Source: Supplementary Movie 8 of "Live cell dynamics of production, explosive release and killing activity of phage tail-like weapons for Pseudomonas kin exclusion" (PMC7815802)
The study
The authors study R-tailocins, phage tail-like particles encoded in bacterial genomes, in Pseudomonas protegens CHA0. They delete the gene regions of individual viral particles and film the mutants together with a closely related strain, P. protegens Pf-5.

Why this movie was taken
It is one of a set pairing Pf-5 with different CHA0 strains. Here CHA0 is Δtail1ΔmyoΔsiph (label "T2"), which can make only tailocin #2 of its predicted viral particles. Mitomycin C, used elsewhere to induce tailocins, was not added. Pf-5 expresses mTurquoise2 (blue); CHA0 is unlabelled and looks dark grey. Tailocins are not labelled. Left: phase contrast/bright field with the blue signal overlaid; right: CFP channel alone (Pf-5 only). Cells are on an agarose patch at 22 °C, imaged every 5 min. The printed clock (time post contact) runs from 60 to 325 min; some movie frames are repeats. Scale bar 5 µm. White arrows, where present, were added by the authors.

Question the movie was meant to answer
What happens to cells of each strain over time when Pf-5 grows beside CHA0 that can make only tailocin #2?

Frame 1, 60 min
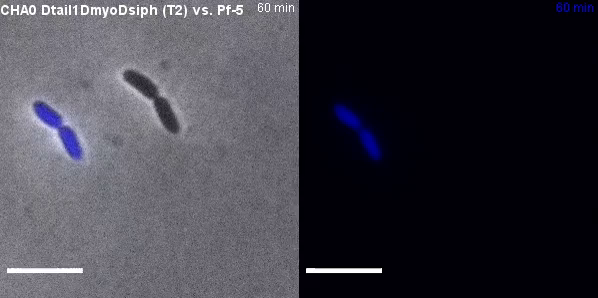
Two sister strains of Pseudomonas protegens share this agarose patch, and the experiment asks whether one can kill the other with a single type of phage tail-like particle. R-tailocins are contractile nanotubes without a capsid or DNA. In other pseudomonads, tail fibres bind specific surface sugars, usually lipopolysaccharide, and the sheath then contracts and drives the tube through the envelope, collapsing the membrane potential. The producer has no way to secrete them: it assembles them inside and must lyse to release them, usually after DNA damage triggers an SOS-type response. A few cells therefore die to arm their kin, which generally resist their own particles. This CHA0 mutant can make only tailocin #2, and without mitomycin C any lysis would have to arise spontaneously or in response to the neighbour. Pf-5 may carry weapons of its own, so death could run either way.

At 60 min both strains look healthy. Each is a pair of sister rods, pinched deeply at the septum and probably finishing division. The CHA0 cells are evenly phase-dark, so their dense cytoplasm is intact, and the Pf-5 cells retain mTurquoise2, so their envelopes are not leaking. The pairs lie several micrometres apart, so any released particle would have to diffuse across that gap.

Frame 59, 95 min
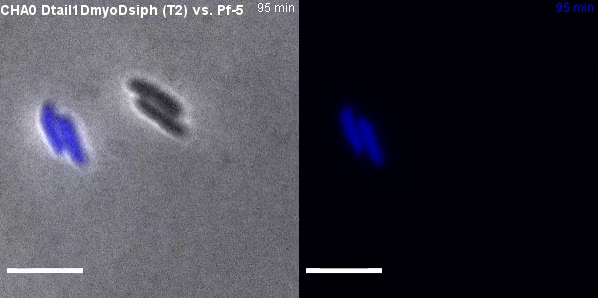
Both strains finish dividing and go straight into another round of growth, so neither is yet paying a visible cost for the other's presence. The CHA0 sisters come apart between 65 and 70 min and the Pf-5 sisters between 70 and 75 min, each pair slipping from end-to-end to overlapping within a single 5-min step. That abruptness suggests the last shared septal wall was cut, probably by peptidoglycan hydrolases, releasing strain built up as the cells elongated under the agarose.

Afterwards the sisters slide alongside each other more slowly. Each rod lengthens by roughly a third to a half by 95 min, and growing cells that adhere to each other and to the agarose would be pushed into this side-by-side packing. All four cells stay rod-shaped, CHA0 remains phase-dark and Pf-5 keeps its mTurquoise2. No cell has lysed, so there is no sign of tailocin release here, though particles being assembled inside intact CHA0 cells would be invisible. The two strains still do not touch.

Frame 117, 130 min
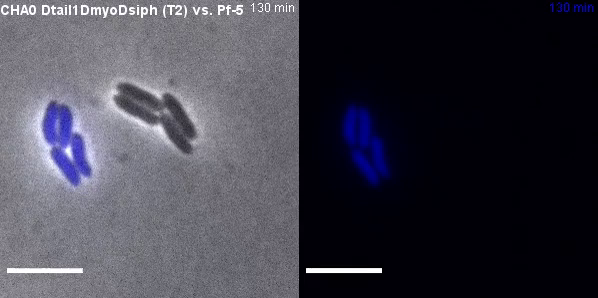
Both strains complete another cell cycle, each going from two rods to four, so neither is yet slowing the other's growth. The CHA0 sisters pinch at mid-cell nearly together by about 110 min and the Pf-5 sisters a little later, by 115 to 120 min. By 130 min the daughters are splayed at an angle across the new poles. Roughly 55 min has passed since the last separation in each strain. The bright patches between sisters before that are halo from slightly defocused gaps, not lysing cells.

This timing says something about the weapon. In other bacteria, a strong SOS response blocks the FtsZ division ring and cells grow into filaments. These CHA0 cells divide on schedule at normal length, so strong DNA damage signalling is unlikely, and tailocin #2 is probably still repressed. All eight cells keep intact, dense cytoplasm, and Pf-5 retains mTurquoise2. Growth has narrowed the gap between the strains to about 3 µm, still without contact.

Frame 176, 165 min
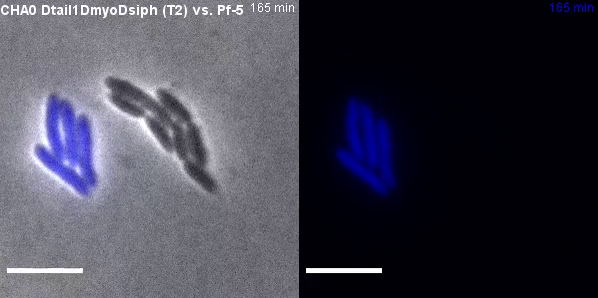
CHA0 moves into a third division while Pf-5 is still elongating, so the mutant armed only with tailocin #2 keeps multiplying and shows no sign of sacrificing cells. The four CHA0 rods lengthen, and constrictions appear by about 150 to 155 min. By 165 min at least three have split into short daughters, which buckle out of line where their new poles meet; the fourth is harder to resolve within the cluster. Regular mid-cell division again argues against a strong SOS response, and every CHA0 cell stays phase-dark.

One Pf-5 cell pivots between 135 and 140 min to lie across the base of its kin, probably as strain from growth overcomes its adhesion. All four then lengthen by roughly half without resolvable separation. This is probably normal lag rather than inhibition, since Pf-5 also trailed CHA0 in earlier rounds, and its retained mTurquoise2 indicates intact envelopes. The strains are now about 2 µm apart, still not touching.

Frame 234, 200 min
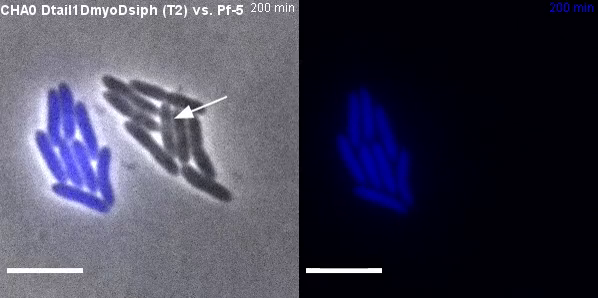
Pf-5 catches up in this interval, while one CHA0 cell that the authors mark from 195 min may be starting to fail. The four Pf-5 rods split at about 180 min, giving eight by 185 min. That is roughly 50 min after their last division, which supports the earlier reading that they were lagging rather than inhibited. All eight keep elongating and retain mTurquoise2.

CHA0 resolves into eight rods, so the fourth cell had also divided. An inner rod swings in beside two of its kin by 180 min, probably pushed by growth, and by 200 min some outer rods look constricted again. That inner rod is the marked one. Nearly as phase-dark as the rod beside it at 180 to 185 min, it has only about two thirds of that neighbour's contrast from 190 min, then holds steady with its outline intact. Thinning of its cytoplasm before lysis would do this, as expected of a tailocin producer. Simple defocus is unlikely, since the adjoining rod stays dark, but another inner rod is about as pale, so crowding could still explain it. It has not burst and is not filamentous. It lies about 4 µm from the nearest Pf-5 cell, so no contact-dependent Pf-5 attack could explain the paling.

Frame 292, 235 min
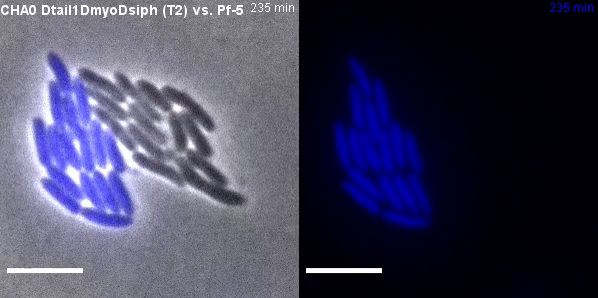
The paling CHA0 cell dies, which settles the earlier doubt: this is lysis, not crowding. Still at a little over half its neighbour's phase contrast at 205 min, it drops to about a quarter by 210 min and almost none by 215 min while keeping its rod outline, and is little more than a ghost by 220 min. Its cytoplasm has evidently leaked out, while the rod right beside it stays dark. That rod divides between 220 and 225 min, one daughter sliding forward, and by 235 min growing kin have largely closed over the place. The fade over 10 to 15 min suggests a gradually failing envelope, unlike the abrupt rounding and bursting, within seconds to a minute, described for *P. aeruginosa* explosive lysis (PMC4834629).

A producer cell releasing tailocin #2 could look like this, but the particles are unseen and other causes of death remain possible. The cell was still about 3 µm from the nearest Pf-5 as it failed, and the two strains only met at about 210 to 215 min, so contact with Pf-5 did not start it.

Adjacent CHA0 kin keep dividing, consistent with resistance to their own particle. Some inner ones look greyer, perhaps only from crowding. Pf-5 also divides, between about 215 and 225 min, and retains mTurquoise2, so no Pf-5 cell has visibly died.

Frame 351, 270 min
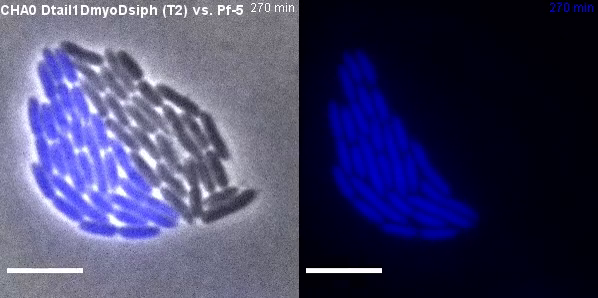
Pf-5 passes through another division after the CHA0 cell's death, so that lysis has not visibly harmed its neighbours. Its rods elongate until about 260 min, and by 270 min many have split, including the single rod along the lower edge. This comes about 45 min after their last round, with no slowing. In other pseudomonads, a tailocin hit collapses membrane potential within minutes, so these growing, mTurquoise2-retaining cells probably took no lethal hit. The likeliest reason is that tailocin #2 does not recognise Pf-5, which carries the same tailocin itself and is unaffected by extracts of it (PMC9213528). In the companion films where CHA0 can make tailocin #1, Pf-5 cells lose mTurquoise2 some 20 to 50 min after one or two CHA0 cells lyse, so few lysing cells can be enough. Too few particles reaching Pf-5, or a death unrelated to tailocins, cannot be excluded here.

CHA0 also keeps dividing, and no further cell clearly fades to a ghost. Its greyer inner rods have divided too, so their paleness is probably optical crowding rather than leakage. At the far tip, freshly divided daughters pivot side by side by 260 min. Growth then closes the notch between the colonies, bringing many more cells of both strains into contact, with no visible killing along the border.

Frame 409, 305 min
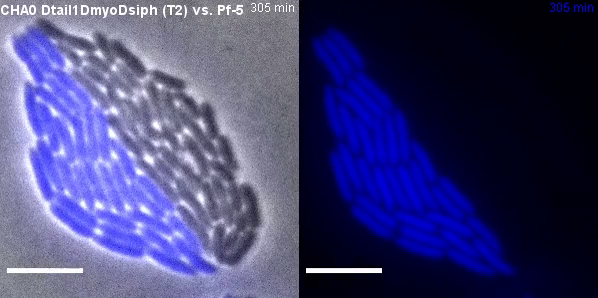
Both strains go on growing through a lengthening zone of contact, so the CHA0 cell's death still has no visible consequence for Pf-5 more than an hour later. The last long Pf-5 rods near the meeting point split by about 280 min. Their daughters then elongate in aligned rows, pushing Pf-5's leading tip along the base of CHA0. Border cells keep their rod shape and mTurquoise2, arguing against lethal hits or envelope leakage there. Most Pf-5 rods look long rather than freshly divided by 305 min, as expected about 30 min into their cycle.

CHA0 enters another round of division, with many short daughters by 295 to 305 min. At its far tip, cells swing inward between 275 and 280 min and then pack into a curved cluster, probably buckling under growth pressure. No new CHA0 ghost is clear, although crowding could hide an early fade among the greyer inner cells. Lysis therefore remains rare, consistent with sporadic, uninduced tailocin release rather than a colony-wide response to Pf-5.

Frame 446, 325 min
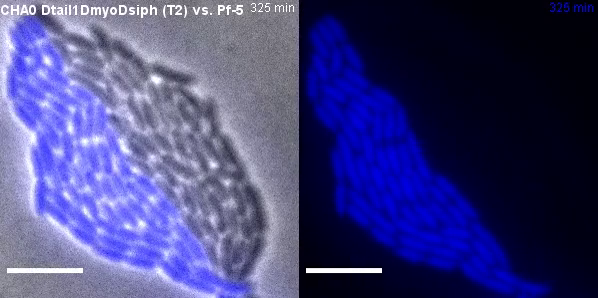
Pf-5 completes one more round of division beside CHA0, so the movie ends with neither strain visibly suppressed. Its long rods split mainly between about 310 and 320 min, leaving many shorter daughters, most clearly at the upper tip, where they shift against each other and fill out the outer edge. This is again roughly 45 min after the previous round, and mTurquoise2 is retained up to the border. The lower tip slides further beneath CHA0, probably driven by growth of the rods behind it.

CHA0 also expands: its outer rods align and fill the notch along the free edge by about 320 min. Inner cells look greyer and blurred, probably from crowding or focus, and no new ghost is clear.

Overall, one CHA0 cell lysed and no Pf-5 cell visibly died. A single uninduced lysis cannot prove resistance, but the outcome fits other evidence that tailocin #2 does not target Pf-5 (PMC9213528). In the companion film of this same mutant treated with mitomycin C, several CHA0 cells lyse, some directly against Pf-5, and Pf-5 still keeps growing, so a small dose is unlikely to be the whole explanation.

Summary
R-tailocins are contractile, phage tail-like particles, known from other pseudomonads to kill by puncturing a target's envelope; producers must lyse to release them. Here CHA0 can make only tailocin #2, without mitomycin C. From two rods each at 60 min, both strains grew through repeated division cycles. CHA0 divided at normal length without filamenting, so a strong, colony-wide SOS response was unlikely. From 190 min one inner CHA0 cell was paler than the rod beside it, though no paler than some other inner cells. Its phase contrast then collapsed between 205 and 215 min, it was little more than a ghost by 220 min, and its place was largely closed over by 235 min. It failed about 3 µm from the nearest Pf-5 cell, and the strains met only at about 210 to 215 min, so contact did not trigger it. Afterwards both colonies expanded along a lengthening border. Pf-5 divided at about 215 to 225, 260 to 280 and 310 to 320 min, keeping its rod shape and mTurquoise2. CHA0 also kept dividing, with no clear second ghost.

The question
One CHA0 cell lysed (collapsing from 205 min, ghost by 220 min), while its neighbours kept dividing. Every Pf-5 cell that could be resolved kept mTurquoise2 and the colony kept growing, including along the border at 270 and 325 min, so no Pf-5 death was visible. In companion films where CHA0 can make tailocin #1, Pf-5 loses much of its mTurquoise2 area in sudden steps some 20 to 50 min after one or two CHA0 cells lyse; nothing of that kind happens here. Other work finds that Pf-5 carries tailocin #2 itself and that extracts of CHA0 tailocin #2 do not affect it (PMC9213528). Together these favour Pf-5 being insensitive to tailocin #2. The limits remain: the particles are unlabelled, so this movie alone cannot separate tailocin-linked lysis from another death, and a single lysis some 3 µm away may have delivered few particles. Crowding could also hide late deaths among the inner CHA0 cells.

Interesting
First, the dying CHA0 cell lost its contrast over roughly 10 to 15 min while keeping its rod outline. Its envelope may have leaked gradually, unlike explosive lysis. I am fairly sure of the fade but not of the mechanism, and the earlier pallor at 190 to 205 min may be only crowding. Faster imaging with propidium iodide and a labelled tailocin sheath, in strains lacking tailocin #2 or its lysis genes, would test it.

Second, only one of the eight CHA0 cells present at 195 min visibly died, while close kin divided normally. This could be stochastic induction in a single cell or chance damage. With one event, confidence is low; an SOS or tailocin promoter reporter followed through many lineages, with and without Pf-5, would distinguish these.

Third, Pf-5's colony area doubled about every 45 to 55 min from 60 to 255 min, with no dip at the CHA0 lysis or at first contact. Its divisions came slightly closer together later (just over 50 min apart early, about 40 to 45 later) without faster growth, so its cells were probably dividing at a smaller size rather than speeding up. I am fairly sure of the steady growth and less sure of the size change; lineage tracking of Pf-5 alone and beside tailocin-free CHA0 would show whether the neighbour matters.

